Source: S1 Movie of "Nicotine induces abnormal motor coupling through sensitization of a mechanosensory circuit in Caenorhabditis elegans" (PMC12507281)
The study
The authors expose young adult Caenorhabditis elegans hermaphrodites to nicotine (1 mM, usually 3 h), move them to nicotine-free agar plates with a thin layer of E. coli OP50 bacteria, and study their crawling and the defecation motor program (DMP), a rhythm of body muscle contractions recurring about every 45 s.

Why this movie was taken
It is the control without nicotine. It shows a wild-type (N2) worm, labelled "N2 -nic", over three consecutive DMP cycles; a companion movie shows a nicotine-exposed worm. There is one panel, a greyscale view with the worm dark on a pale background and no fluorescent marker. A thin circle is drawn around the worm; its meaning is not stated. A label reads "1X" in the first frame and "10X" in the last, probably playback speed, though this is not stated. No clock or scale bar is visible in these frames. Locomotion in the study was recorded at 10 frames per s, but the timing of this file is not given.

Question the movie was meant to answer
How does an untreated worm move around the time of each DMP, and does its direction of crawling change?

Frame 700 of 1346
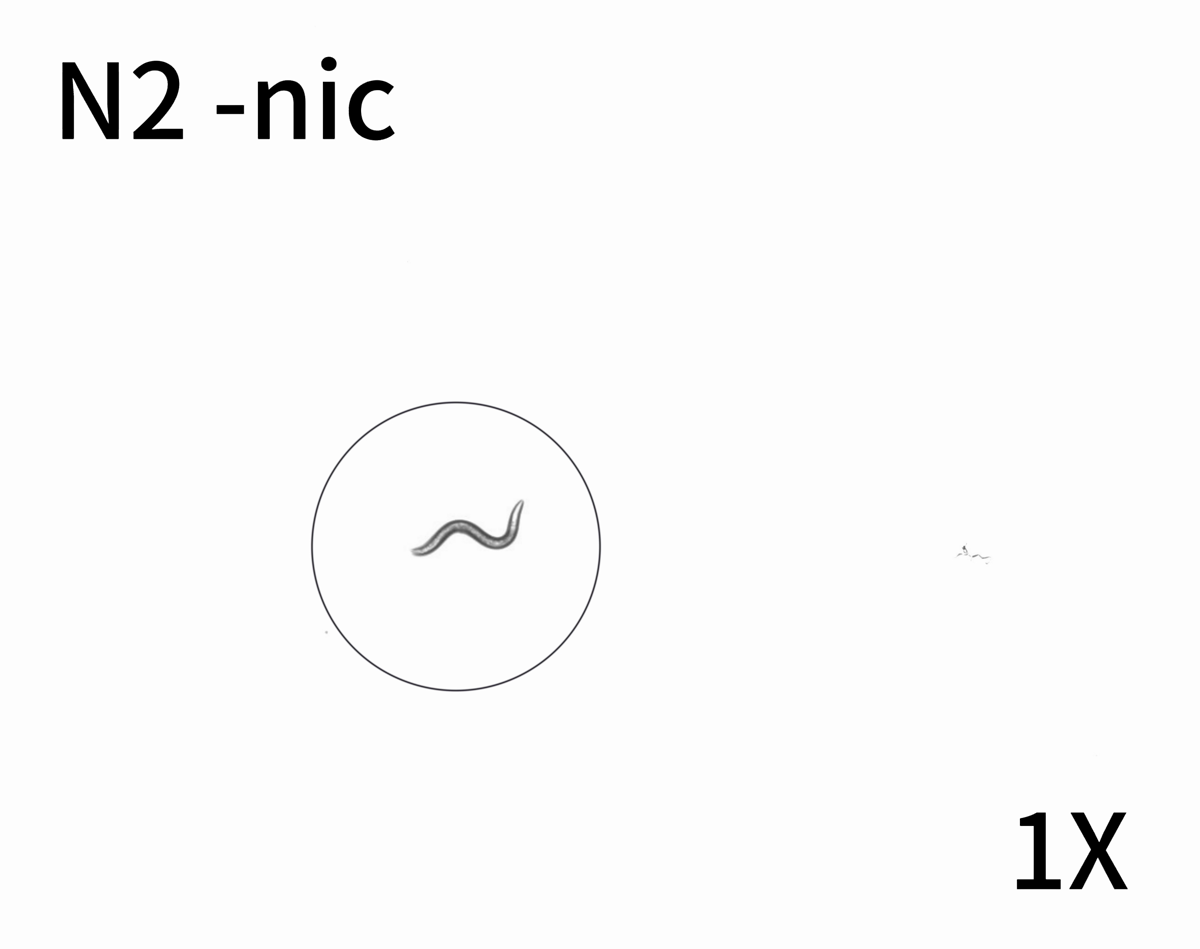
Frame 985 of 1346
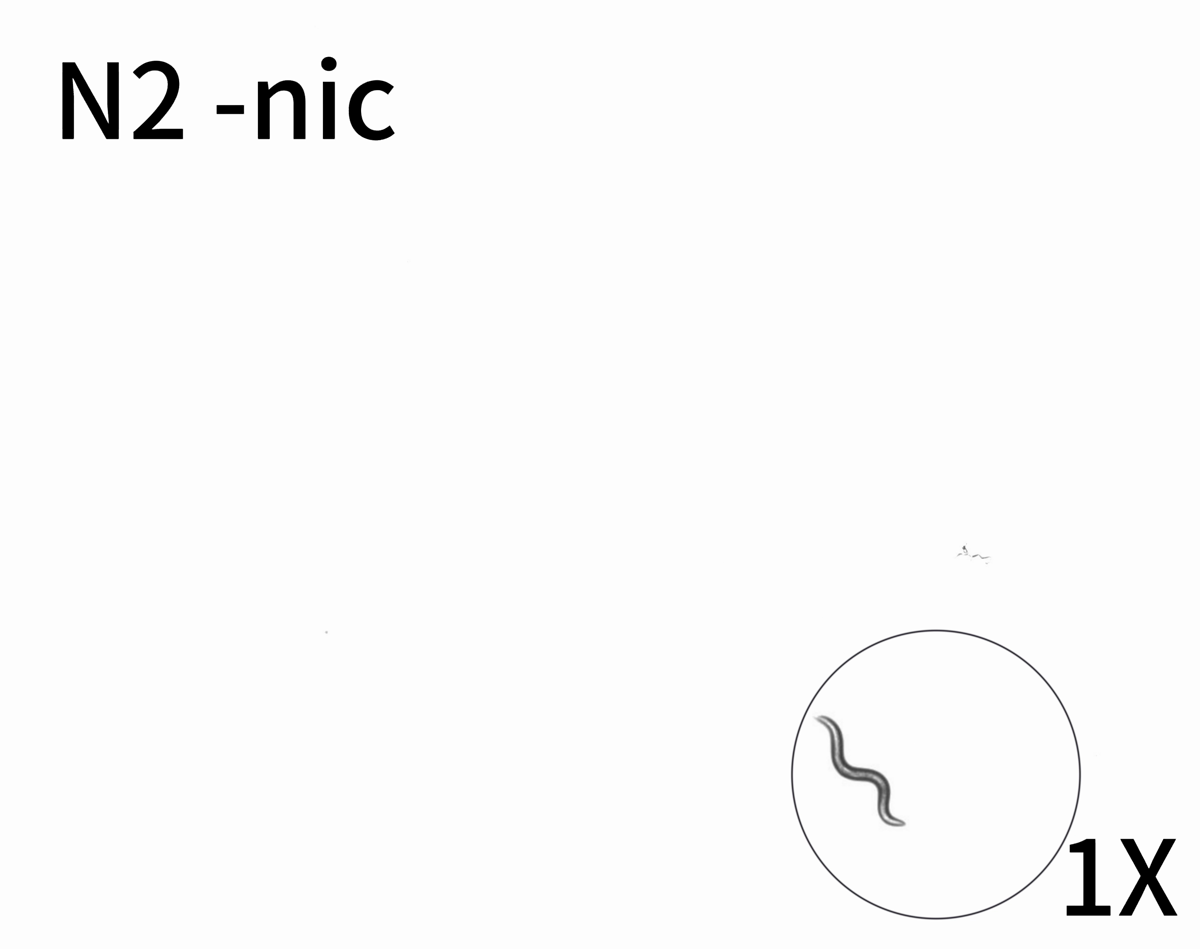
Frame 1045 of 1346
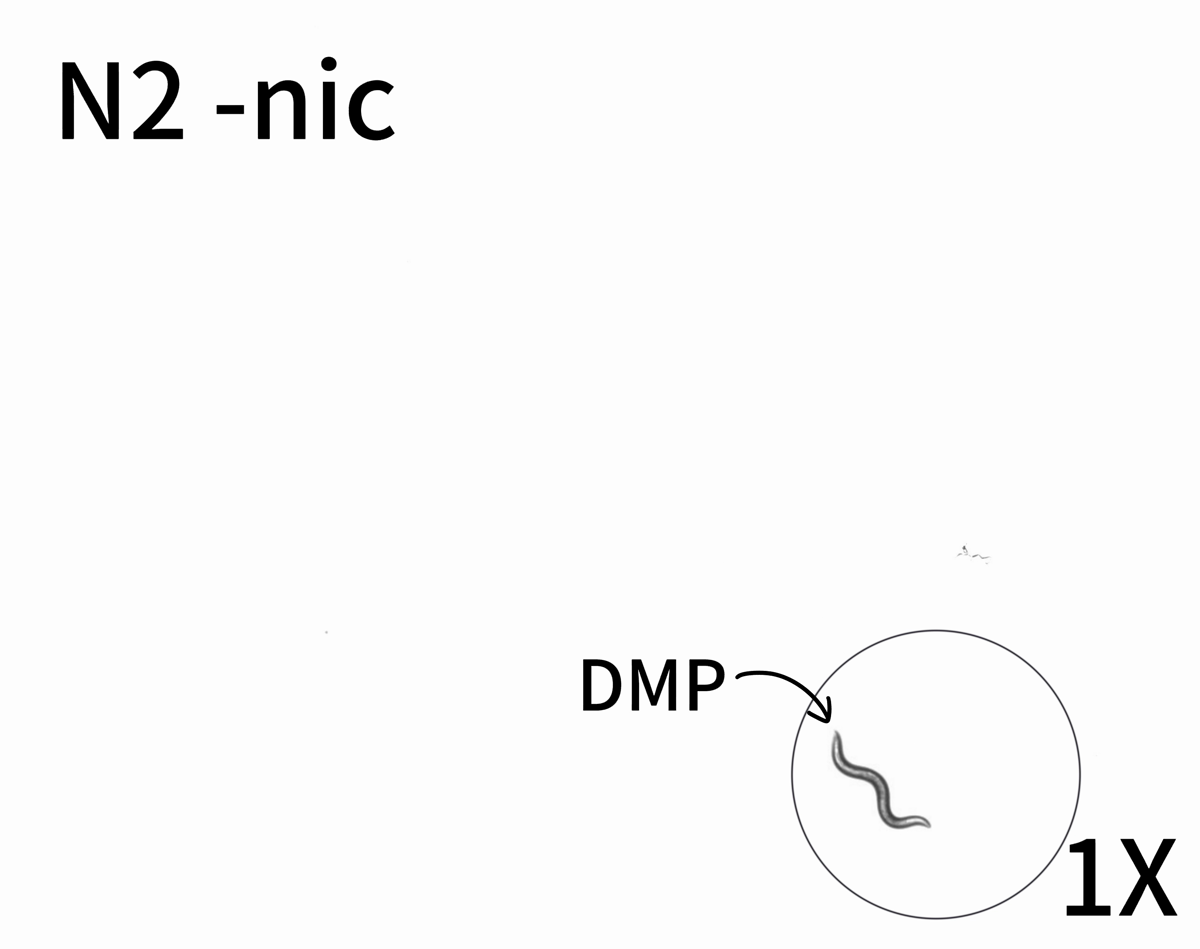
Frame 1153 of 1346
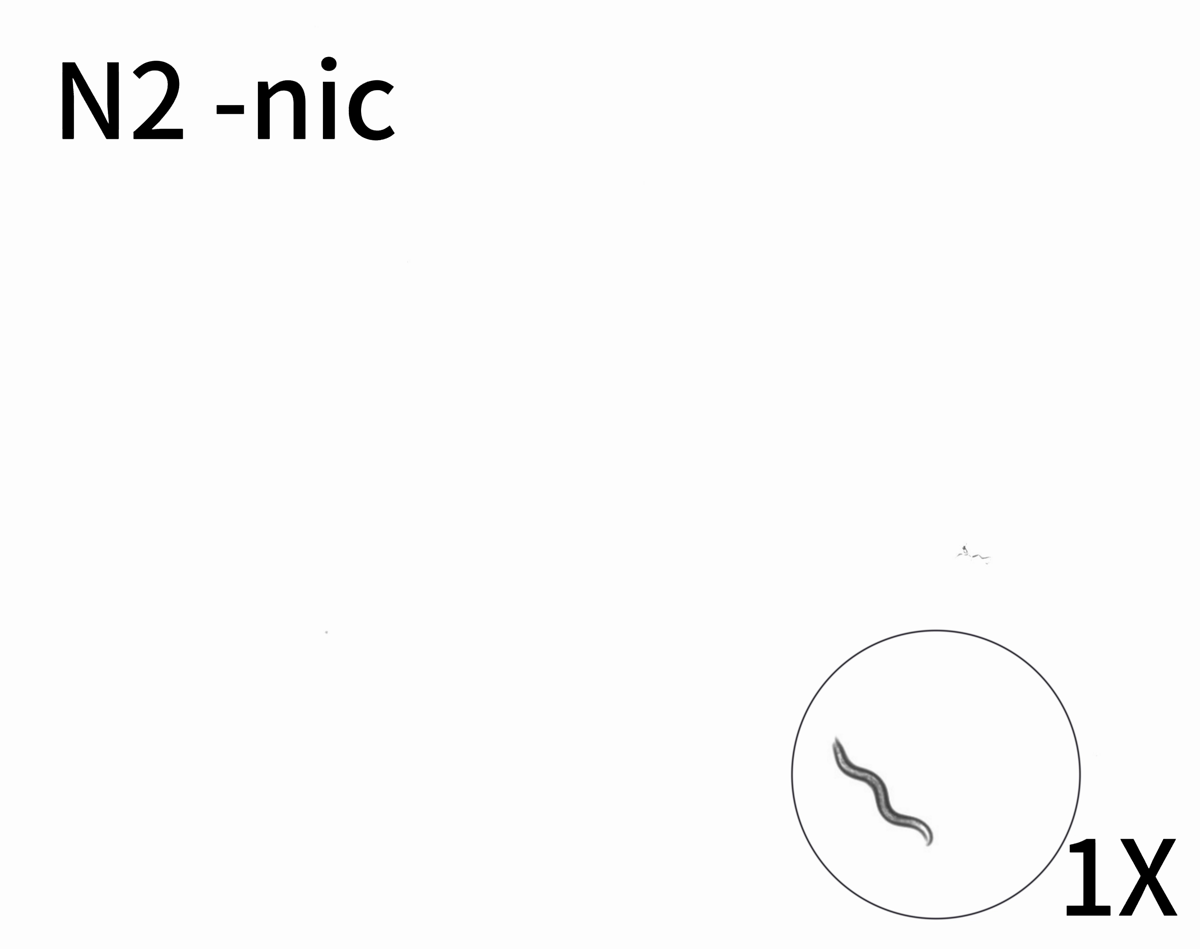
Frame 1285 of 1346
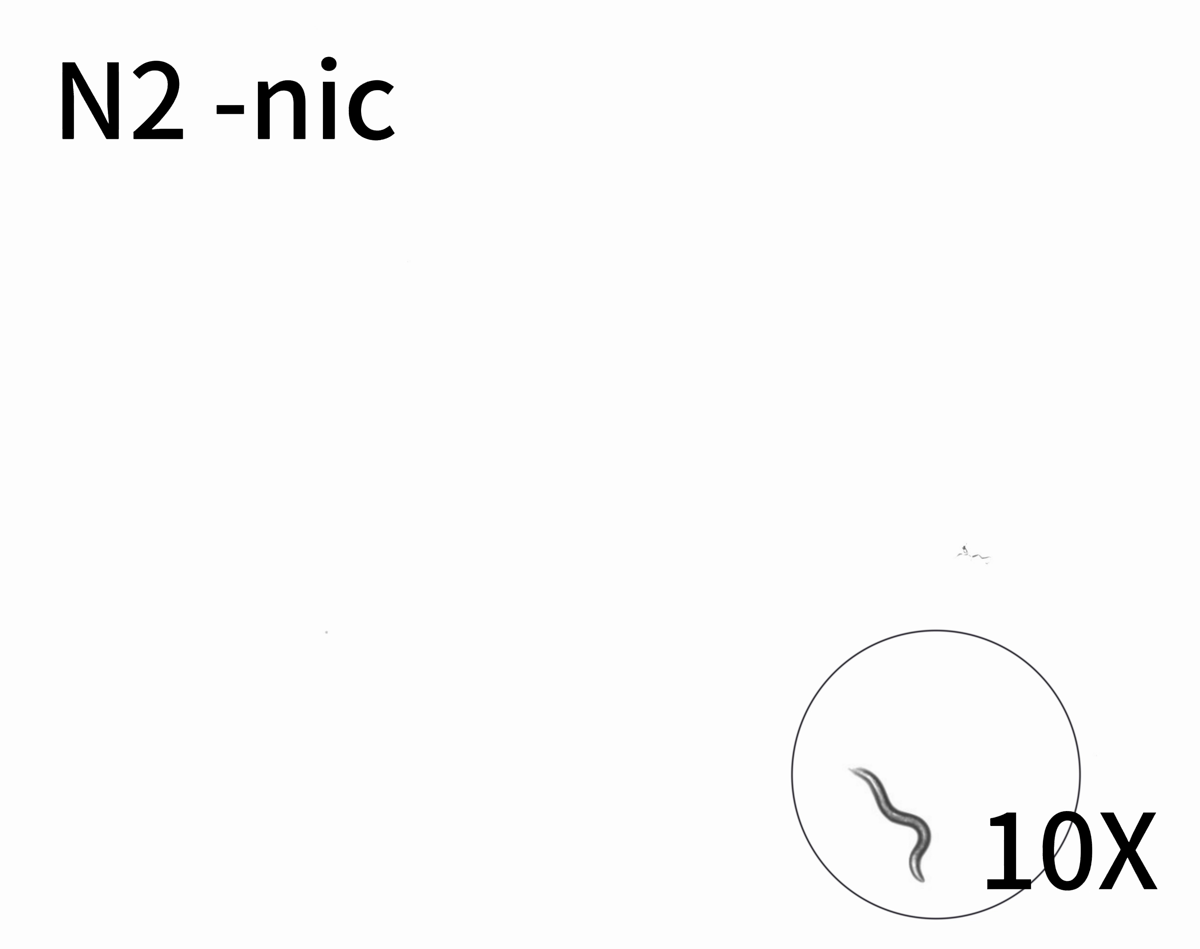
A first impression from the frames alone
The head keeps swinging while the body wave is stopped by the posterior contraction. Seen: during the third posterior contraction the midbody stays almost still for about 70 frames, slipping back by no more than about a hundredth of a body length. Over the same period the head straightens and curls repeatedly, ending in a steep curl at frame 1153. Established: head and body oscillators can be separated (PMC5780044), and the head has its own motor neurons such as SMD and RMD. Inference: the DMP may withdraw drive from the body wave behind the head and spare head oscillation, so the interruption is regional and not a global motor stop. Alternatively, the stiffened rear may act as an anchor, leaving only the free head able to move even if B-type drive continues. The background does not mention this dissociation.

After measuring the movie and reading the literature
Worm's nose keeps flexing during crawling pauses
When a crawling worm stalls during defecation, the tip of its head keeps flexing while the neck and body stand still, but a worm in another movie does the same just before defecating, so it looks like ordinary head-casting during any pause rather than something defecation does.

The observation is real but smaller and less special than described, and the mechanism cannot be tested here because no neuron is imaged and no contraction mutant is shown.

I traced the worm's midline in all four movies, 12 DMPs in all. In the third cycle of the untreated worm the body wave is nearly stopped from about frame 1078 to 1153. The nose flexes twice in that time, to one side. Motion is confined to the front 15-18% of the body; at 20% it has fallen to the level of the stalled body. So the nose flexes, while the neck bend that starts each body wave stops. Nose speed also more than halves (98 to 43 deg/s). The steep curl at 1153 is probably the first bend of resumed crawling. This full stall is 1 of 3 DMPs in this worm and, with runs of at least 45 frames, 3 of 12 overall, one of them the turning point into a reversal.

Is the moving nose a property of defecation? The clearest evidence that it is not is one event: an acr-16 worm on nicotine stands still with a flexing nose for tens of frames before its DMP arrow. In the 3 segments with slow frames both inside and outside the DMP window, nose speeds were 43 and 58, 53 and 70, 81 and 69 deg/s. Across 95 windows nose speed did not follow wave speed, whereas neck speed did. In 7 of 7 segments the nose kept more of its speed than the neck.

Some results go the other way. Nose speed fell in 6 of 7 segments, so it is not independent of the body. It was lower inside the DMP window in 2 of 3 paired segments. Slow windows were commoner after a DMP (11 of 40 against 6 of 55, p=0.056), windows within a worm are not independent, and I have no clean full stall away from a DMP in wild type without nicotine.

The best explanation is ordinary head-casting exposed by a slow body wave. Kaplan et al. (PMC7014571) describe non-propagating head-casts that become more frequent as body bends slow. Nagy et al. (PMC4657007) report suppressed forward movement and separately modulated anterior curvature between the two contractions, and the source paper's Fig 1E plots the speed dip. I found no paper that describes nose flexions within the DMP stall, so this is a new instance of a known kind. The 30 frames per s scale is inferred and gives long cycles for this worm, so rates are approximate.

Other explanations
1. The DMP specifically withdraws body-wave drive and spares the head: about 8%. For: slow windows are commoner after a DMP (11 of 40 against 6 of 55, p=0.056), and DMP-linked slowing is established (PMC4657007; Fig 1E). Against: the neck stops too, the nose itself slows, and a body stall with a moving nose precedes a DMP. No neuron was imaged.

2. Stiff rear as an anchor: about 5%. For: the body shortens (minimum 0.956 of its value before the DMP). Against: the stall lasts to ~3.6 s at 30 frames per s, beyond the pBoc drawn in S2D Fig (0-1.5 s), and a stall occurs before a DMP. Untested mechanically.

3. Anterior contraction (aBoc) produces the late curl at 1153: possible for that single event, about 40%. It falls in the estimated aBoc window (S2D Fig), and PMC4657007 reports anterior curvature rising then. Its rival is the first bend of resumed crawling.

4. Tracking noise or splice: about 2%. Flexions are visible by eye, and nose RMS exceeds tail and neck in 9 of 9 slow sets; no splice falls within 1045-1153, only the arrow overlay changes.

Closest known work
Nearest: PMC7014571 (opened), Kaplan et al. 2020. Same: ~1 Hz non-propagating head-casts nested in slower body waves, more frequent when the wave slows, including in on-food dwelling and with ventral-cord cholinergic inhibition. Differs: the passages read do not align to the DMP.

PMC4657007 (opened), Nagy et al. 2015. Same: over thousands of DMP cycles, forward movement is suppressed between pBoc and aBoc, and anterior curvature is measured apart from mid-body and posterior; it stays suppressed between the contractions and rises in aBoc. Differs: averaged curvature magnitude, not nose oscillation.

PMC5780044 (opened): head oscillation persists without premotor interneurons or A/B/D motor neurons. Differs: ablation.

PMC5780042 (opened): head and tail oscillate at different frequencies. Differs: swimming worms, mostly with manipulation.

PMC7252393 (opened): 'body immobile but head mobile' is a routine scoring class in sleep.

Left as new: only the description of nose flexions within a DMP stall, from few events.

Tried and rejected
First segmentation merged the worm with the circle and text; replaced by size limits and opening plus regrowth, and frames where the circle touches the worm were excluded. An apparent stall with a moving head in main cycle 1, frames 238-313, was dropped because the circle hides the head. A 10 frames per s reading of the file was dropped: median BL per file frame is 6-15 times higher in '10X' than '1X' parts, so 10X skips frames. At 30 frames per s, arrow intervals are about 44-49 s (N2 +nic) but about 70-75 s for this worm, longer than the ~45 s of S2C Fig, so absolute times and the '~1 Hz' are uncertain; frame counts are not. Pre-DMP tangent SD in a check failed through angle wrapping and is not used. Twitches above ~1.7 Hz would be missed by every-third-frame sampling. Nose speed during running includes the body wave, which biases the slow/run nose ratio downwards.

